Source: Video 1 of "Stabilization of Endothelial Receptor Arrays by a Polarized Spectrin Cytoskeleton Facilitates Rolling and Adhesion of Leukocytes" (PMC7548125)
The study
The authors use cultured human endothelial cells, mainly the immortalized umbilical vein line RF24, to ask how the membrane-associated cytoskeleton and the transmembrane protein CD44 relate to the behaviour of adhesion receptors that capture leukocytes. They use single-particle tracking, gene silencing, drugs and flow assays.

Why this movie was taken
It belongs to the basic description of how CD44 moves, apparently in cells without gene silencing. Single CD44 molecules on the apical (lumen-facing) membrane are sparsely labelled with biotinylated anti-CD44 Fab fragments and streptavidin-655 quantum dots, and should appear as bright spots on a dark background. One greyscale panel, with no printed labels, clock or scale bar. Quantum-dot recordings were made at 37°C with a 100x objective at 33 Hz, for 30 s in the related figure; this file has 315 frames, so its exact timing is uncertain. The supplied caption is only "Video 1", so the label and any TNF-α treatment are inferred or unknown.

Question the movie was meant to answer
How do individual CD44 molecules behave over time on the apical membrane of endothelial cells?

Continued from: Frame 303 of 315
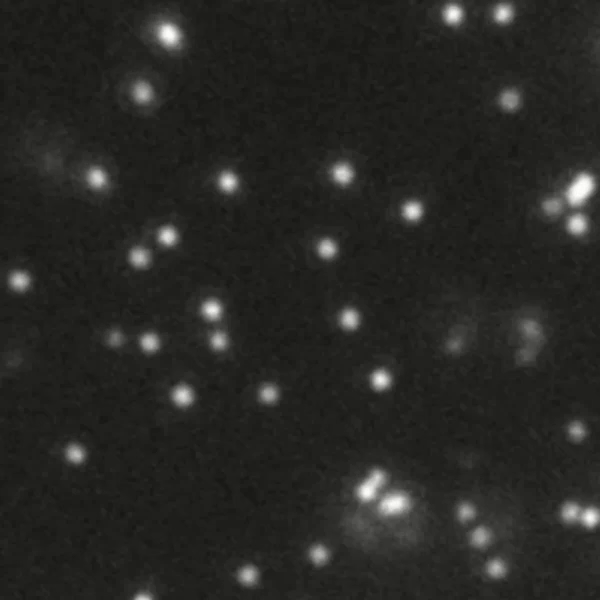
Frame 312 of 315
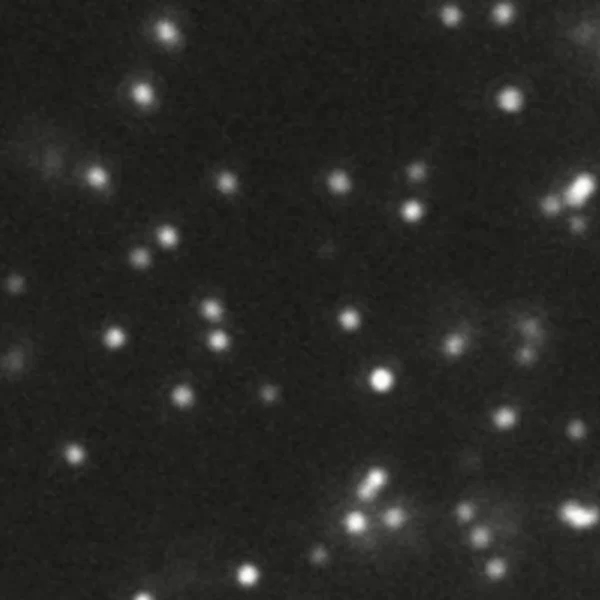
CD44 ends the movie much as it began, with a held majority and a few receptors exploring locally, over about 0.3 s if playback is at 33 Hz. The upper-centre receptor moves little until frame 307, then steps sideways, back and onward, ending about a third of a spot width from its start and closer to the site it held until frame 292. The left-margin receptor turns back outward by about a quarter spot width, jittering on the way. Such reversals suit random diffusion within loose corrals, or on a slack tether, more than directed transport, though these steps are too small to identify the restraint.

Blinking accounts for most other changes. The central receptor is nearly dark at frame 305, back in place at 309 and faint again by 311, so its loss is not internalisation. A neighbour above a held receptor and another at lower right light up by frame 305 and stay put. The horizontal pair's right member goes dark by frame 311, before its partner brightens in place, so neither crossed to the other. The lower cluster changes shape as its members flicker, not by CD44 regrouping.

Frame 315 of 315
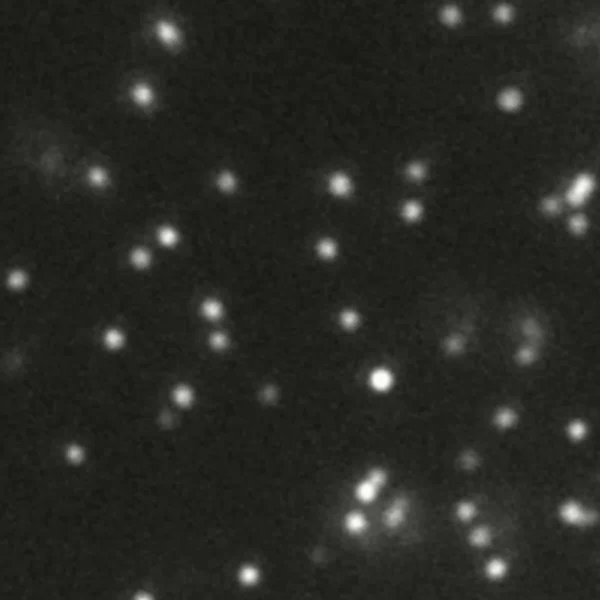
CD44 shows little new behaviour in these last 3 frames (about 0.09 s if playback is at 33 Hz): nearly all labelled receptors stay held. The upper-centre receptor steps about a quarter spot width by frame 313 and is back within about a tenth of a width of the site it occupied until frame 292, as if pulled back by a slack tether or confined around a preferred site, although chance return is possible. The left-margin receptor shifts inward by a similar amount, reversing its latest outward move. The central receptor, dark at frame 312, relights in place by frame 313, and a neighbour below a held receptor flashes at frame 314 and fades by 315, as blinking quantum dots would.

Over the whole movie, individual CD44 molecules fall into a held majority and a mobile minority of roughly eight among about 45, and a few switch between arrest and movement. The receptor right of the trio stayed within about a tenth of a spot width from frame 97 to 185, and the trio-top one within about a quarter from frame 216 to 315. Diffusion at their mobile pace would not stay so still for so long, so these arrests are probably real. Reversible tethering to the cortex or small leaky actin corrals would explain them, but the movie alone cannot tell these apart or rule out some label stuck to the surface.

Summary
CD44 spans the endothelial membrane, and in other work its tail binds cortical actin through ERM and ankyrin motifs, so that it can act as an anchored picket (PMC7152780). Here about 45 probable CD44 molecules were followed for about 9.5 s, if playback is at 33 Hz. Most keep their place from frame 1 to 315, apart from a small shared shift (under a fifth of a spot width), probably stage or cell drift. Roughly eight move well beyond it, and even these stay within a few spot widths. The top member of the upper-left trio leaves its two neighbours in bursts (frames 52-84 and 138-214), separated by a hold at frames 87-136, and is then arrested about two spot widths away from frame 216 (6.5 s) to the end. The receptor to its right hops at frames 24-26, is released after frame 55 (1.7 s), and is held at frames 97-185. What is probably the same molecule then moves, is held at 198-243 and 252-275, and moves again before a last arrest from 287. Reversible cortical tethering or small leaky corrals would explain this. Most blinking dots return in place, so disappearance did not indicate internalisation.

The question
The movie answers partly. Individual CD44 molecules behave heterogeneously: most stay locally held, while a minority diffuse, and some alternate between arrest and movement. Frames 1, 71, 190, 267 and 315 show the held majority beside the displaced trio member and its right-hand neighbour. Frames 134-159, 185-198 and 243-290 show the clearest switches. The arrests last up to about 3 s with scatter close to that of held neighbours, which diffusion at the mobile pace would not produce, so chance pauses are unlikely. Reversals argue against sustained directed transport. The movie cannot separate tethers from small corrals, because no cytoskeletal component is labelled or perturbed. In the paper's second movie one of two panels shows most spots moving freely: about 3% of starting positions are still occupied some 300 frames later, against about three-quarters here. Spots in such recordings can therefore visibly diffuse, although that panel's condition is not identified here. Blinking interrupts identities, some immobile dots could be nonspecifically attached, and absolute diffusion rates need a known scale.

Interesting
1. Held and mobile receptors lie within one or two spot widths of each other, as in the trio and the left-hand horizontal pair. Restraint may therefore act on single molecules or very small domains. Confidence: moderate. Two-colour tracking of CD44 with actin or ezrin, plus a tail mutant, could test this.

2. The upper-centre receptor is held for about 290 frames, wanders up to about two-thirds of a spot width, and is back at its old site by frames 313-315. This suits a slack tether or a corral with a preferred binding site, but a single return may be chance. Confidence: low. Longer tracks with actin drugs or ankyrin and ezrin silencing would help.

3. A hazy patch at upper left lies more than two spot widths away by frame 267, while nearby held receptors stay put. It could be label on a moving out-of-focus protrusion, in a vesicle, or unbound, and may not be one object. Confidence: low. Fast z-stacks with membrane and endosome markers, and an acid wash, could distinguish these.

